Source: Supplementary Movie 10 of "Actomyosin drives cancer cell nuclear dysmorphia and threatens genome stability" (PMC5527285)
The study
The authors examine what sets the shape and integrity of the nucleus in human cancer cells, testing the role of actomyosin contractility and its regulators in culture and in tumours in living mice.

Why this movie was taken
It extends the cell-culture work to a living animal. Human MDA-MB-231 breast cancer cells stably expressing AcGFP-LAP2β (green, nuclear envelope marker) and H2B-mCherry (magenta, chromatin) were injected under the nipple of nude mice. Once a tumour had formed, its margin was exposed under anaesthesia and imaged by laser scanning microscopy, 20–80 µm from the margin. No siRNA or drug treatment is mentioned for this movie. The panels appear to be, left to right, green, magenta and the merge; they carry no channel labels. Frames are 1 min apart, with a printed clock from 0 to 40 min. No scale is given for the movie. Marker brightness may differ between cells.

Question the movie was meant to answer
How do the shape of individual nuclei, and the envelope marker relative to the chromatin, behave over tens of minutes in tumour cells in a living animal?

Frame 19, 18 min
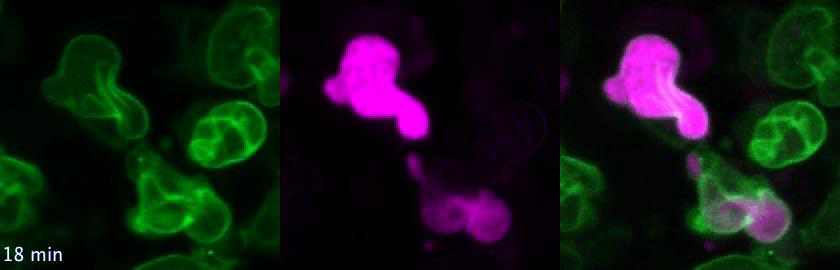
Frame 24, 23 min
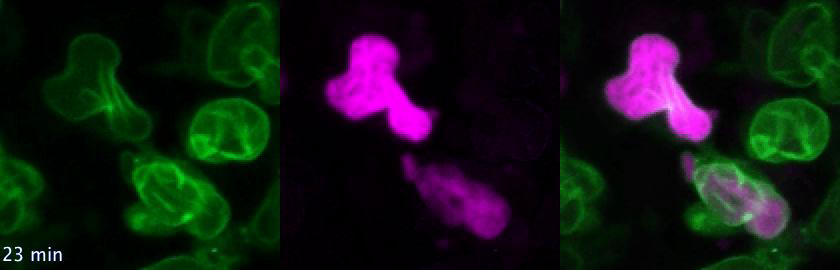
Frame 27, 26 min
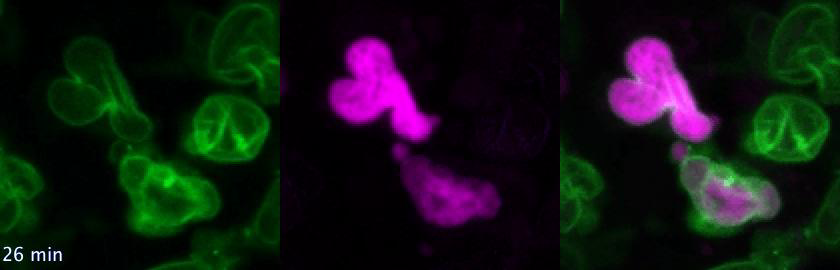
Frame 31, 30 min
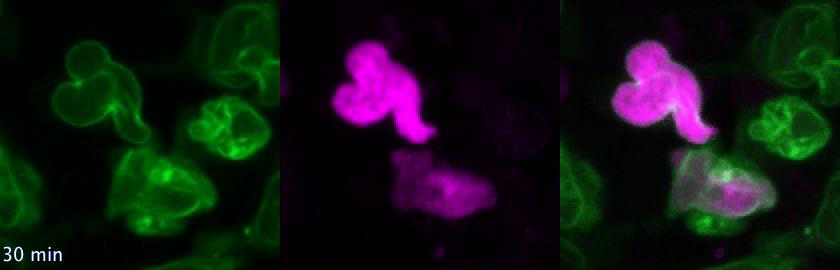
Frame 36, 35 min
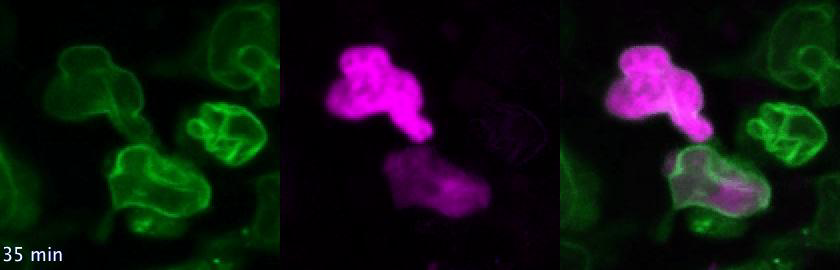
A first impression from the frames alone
A compact LAP2β-rich patch forms at the bleb neck while the bleb inflates, then disperses. Frames show: a small patch brighter in LAP2β than the rest of the rim appears at the bleb/body junction around frames 26-27. It stays at the junction through frames 28-31 while the bleb swells, and has broken into ordinary lines by about frame 34. The notes describe the bleb but not this focus. Established: LAP2β has a LEM domain that binds BAF, and BAF with LEM-domain proteins gathers where envelope ruptures are repaired. Inference: the patch could be a repair or reinforcement site at a torn or strained neck, which would make it a rupture signature in a tumour without any leakage reporter. The simpler reading is surplus membrane piled edge-on at the neck.

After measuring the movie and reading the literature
Bright envelope spot is probably a folding crease
In one tumour-cell nucleus, a bright spot on the nuclear envelope near a growing bulge is real, but it grows out of an inward crease already there minutes before and is about as bright as a long-lived crease elsewhere on the same nucleus, so it is probably a fold and there is no evidence for a repair site.

This rests on one patch in one nucleus. The deciding tests, a z-section through the spot and a leakage or BAF reporter, do not exist for it.

The nucleus sits in a breast-tumour xenograft and changes shape every minute. While an H2B-poor bleb swells at its upper left, a small LAP2β-bright patch stands out on the upper edge. The patch is real: it peaks at 218-224 on the display scale in frames 26-31 against a surround of 115-129, covers roughly 3 µm², and fades to 133 by frame 36. It is unclipped, and Movie 11, a wider view of the same recording, shows the same time course.

Two details of the first description fail. In frames 21-24, about five minutes earlier, the patch is already a hook of rim turned inward, at 180-196. And it lies on the flank of the chromatin-rich body, about 4 µm by eye from the bleb boundary, not at the neck.

The one measured comparison is in the same nucleus. The cleft under its other lobe reads 203-223 throughout frames 1-24, with integrated excess overlapping that of the patch. The patch's excess is 2.9-3.3 median rims, on the border of the first reader's own refutation test, with unknown display scaling. By eye, clefts of the neighbouring nucleus also have bright vertices, as do published panels.

Some measurements go the other way. Integrated excess rises by about a third between frames 21 and 26, so simple compaction is not the whole story, and the surrounding haze brightens too. The comparison cleft lasts over 20 min, the patch only minutes. Cytoplasmic membrane in the groove probably adds signal.

The proposed mechanism fails on the reagent as described in Methods: the cells carry rat LAP2β residues 244-453 fused to AcGFP, whereas the BAF-binding LEM domain lies around residue 124. This reporter cannot be drawn to a tear by its own LEM domain. Membrane could still be carried there by endogenous proteins, since BAF recruits these and membranes to ruptures; that is untested.

The paper describes envelope gaps in the bright neighbour, calls the event a potential rupture, and does not discuss this patch; its z-sections centre on the other nucleus. Envelope folds and invaginations are well known.

I conclude that this is most likely an envelope crease that tightened and reopened (about 85%). What is seen is the brightness and its origin from the rim; stacked membrane and its cause are inferred. The finding is ordinary.

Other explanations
1) Repair focus drawn by LEM/BAF (~4%). For: transient, minutes long, during a bleb, with a rise in integrated signal. Against: Methods say the MDA-MB-231 line was made with pIRESpuro3-AcFL-LAP2β, rat LAP2β residues 244-453, and the BAF-binding LEM domain contains Leu124 (human numbering), so the reporter lacks it; the spot is not at the neck and begins at least 5 min before the stated onset. Not excluded: membrane carried in by endogenous LEM proteins. The long-lived cleft could also be a chronic damage site; untested.
2) Cytoplasmic/ER LAP2β-positive membrane in or over the groove (~10% as main cause, likely a contributor). For: H2B-poor green haze above the patch and a green H2B-poor mass below the nucleus; the rising ring. Against: the patch descends from the rim.
3) Focus or export artefact (~1%). Against: present in both encodings, not clipped, other structures sharp. Rotation that brings a different part of the fold into plane remains possible and is a form of the fold reading.

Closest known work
Nearest: PMC8834579 (passages opened): envelope invaginations and large folds occur in many cells and 2D images can confuse the two; same kind of structure, but not this live case in a tumour. PMC5527285 (source, opened): same movie, envelope gaps in the neighbour nucleus; does not describe the patch. PMC8909658 (passages opened): BAF recruits LEM-domain proteins and membranes to laser ruptures; has rupture ground truth, absent here. PMC9857342 (passages opened): the LEM domain of LAP2 contains Leu124 and binds BAF; shows what fragment 244-453 lacks. PMC9617480, PMC11445188 (search openings only): lamin C/BAF/cGAS at ruptures; rupture-repair imaging pipeline. Left as new: only a one-nucleus description of a crease brightening and fading over about 15 min.

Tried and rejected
H2B as a rupture test: H2B is slightly higher at the patch than around it (102-120 against 82-110, frames 26-31), so no chromatin gap there, but this cannot test leakage. Track before frame 21 discarded. Foci counts in Movies 11 and 12 (55-78 and 88-141 per frame) include ER, debris and repeated hits on one rim, so they are not fold frequencies and no drug comparison is made. Rim profiles follow the H2B outline, which misses some envelope, so rim multiples are rough. The neighbour's bright vertices were judged by eye, not measured. Movie 7 was not opened: it has mCherry-NLS but no LAP2β. The original BAF repair paper did not come up by title. My first draft gave the cleft excess as 7,200-9,100 and called it equal to or above the patch; the correct range is 6,800-9,100, which overlaps.

